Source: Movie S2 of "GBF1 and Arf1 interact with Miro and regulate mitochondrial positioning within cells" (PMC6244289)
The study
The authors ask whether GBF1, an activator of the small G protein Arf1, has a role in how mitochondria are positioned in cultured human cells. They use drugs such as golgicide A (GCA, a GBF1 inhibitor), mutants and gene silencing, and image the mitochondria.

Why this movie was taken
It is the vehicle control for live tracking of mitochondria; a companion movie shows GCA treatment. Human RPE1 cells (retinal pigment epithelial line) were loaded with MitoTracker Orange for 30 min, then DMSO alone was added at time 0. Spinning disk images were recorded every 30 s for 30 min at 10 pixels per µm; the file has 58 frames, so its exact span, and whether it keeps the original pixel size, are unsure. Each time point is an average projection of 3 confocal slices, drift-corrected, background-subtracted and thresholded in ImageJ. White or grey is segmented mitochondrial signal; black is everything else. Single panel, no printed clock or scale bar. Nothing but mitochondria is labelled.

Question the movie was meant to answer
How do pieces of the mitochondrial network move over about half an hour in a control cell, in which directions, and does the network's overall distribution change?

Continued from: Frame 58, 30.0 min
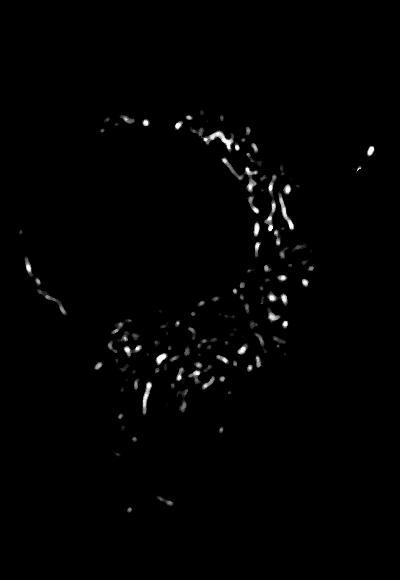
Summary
RPE1 mitochondria are probably held in a broad distribution by microtubule motors, anchoring, and fusion and fission. Neither motors nor microtubules are labelled here. At 0 min, mitochondria form a compact cluster and a looser field on opposite sides of the presumed nucleus, with tubules filling a narrow extension.

Most then move locally. The hooked tubule is drawn toward the cluster (2.6–4.7 min), a rod beside the flanking row reverses repeatedly (6.3–8.4 min), and neighbours move in opposite directions (8.4–13.2 min). Most apparent joins and breaks are reversible.

The clearest lasting change is in the extension. Its mitochondria draw inward together in two phases, 6.3–9.5 min and 13.7–17.9 min, with little net change between, probably carried by its retraction. Its outer end withdraws by roughly 12 µm, if the original scale was kept. By 30.0 min the extension is nearly empty, the looser field's outer part is sparse, and mitochondria fill the flank between the two groups, making a crescent. Signal fades and recovers across the cell at 13.2 and 18.4 min, and the whole pattern jumps between 23.2 and 23.7 min, from refocusing and perhaps missing time. Cell-wide compaction therefore cannot be measured reliably, and later times are approximate.

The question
The movie answers it partly. Pieces mostly shuffle near their sites, with short runs inward, outward and around the presumed nucleus. The rod's reversals (6.3–8.4 min), the opposing movements at 9.5 and 13.2 min, and the inward and outward movers at 28.4–30.0 min show this best.

The overall distribution does not collapse around the whole nucleus, but it is not unchanged. Inward redistribution in the extension is well supported, because its end lies farther in at each refocused view (0.0, 13.2, 18.4 min). Other losses from outer regions, the one-sided crescent and the tightening at 22.6 min are less certain, since they depend on focus or cross the break in the record. One thresholded cell, without an outline, cannot establish normal variability or GBF1's role.

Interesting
1. The extension's mitochondria draw inward together at about 1 µm per minute, pause, then resume (6.3–17.9 min). Cell-shape change may therefore reposition mitochondria without altered motor activity, and a control cell can show strong local inward movement. I am confident of the inward shift, less sure of its cause. Imaging membrane and microtubules together, and measuring mitochondrial position relative to the cell edge, would test it.

2. Neighbouring mitochondria repeatedly join and part: the hooked tubule and cluster (4.7–5.8 min), the ring (7.4–12.1 min), the far-side strand (12.1–13.2 min) and the hairpin (26.3–28.9 min). Fusion soon followed by fission is known from HeLa cells [PMC3359327], but mere contacts or flickering thin links could look the same here. I am moderately sure they touch, unsure they fuse. Photoactivated matrix GFP would reveal mixing; mitofusin loss should reduce it.

3. One mitochondrion far outside the crescent stretches outward, then becomes two separated pieces (28.4–28.9 min) with almost the same combined signal. Pulling on one end while the other is anchored could promote fission. I am moderately confident, since a hidden link or overlapping neighbours remain possible. Faster volumetric imaging with labelled DRP1 and microtubules, plus kinesin-1 depletion, would test it.

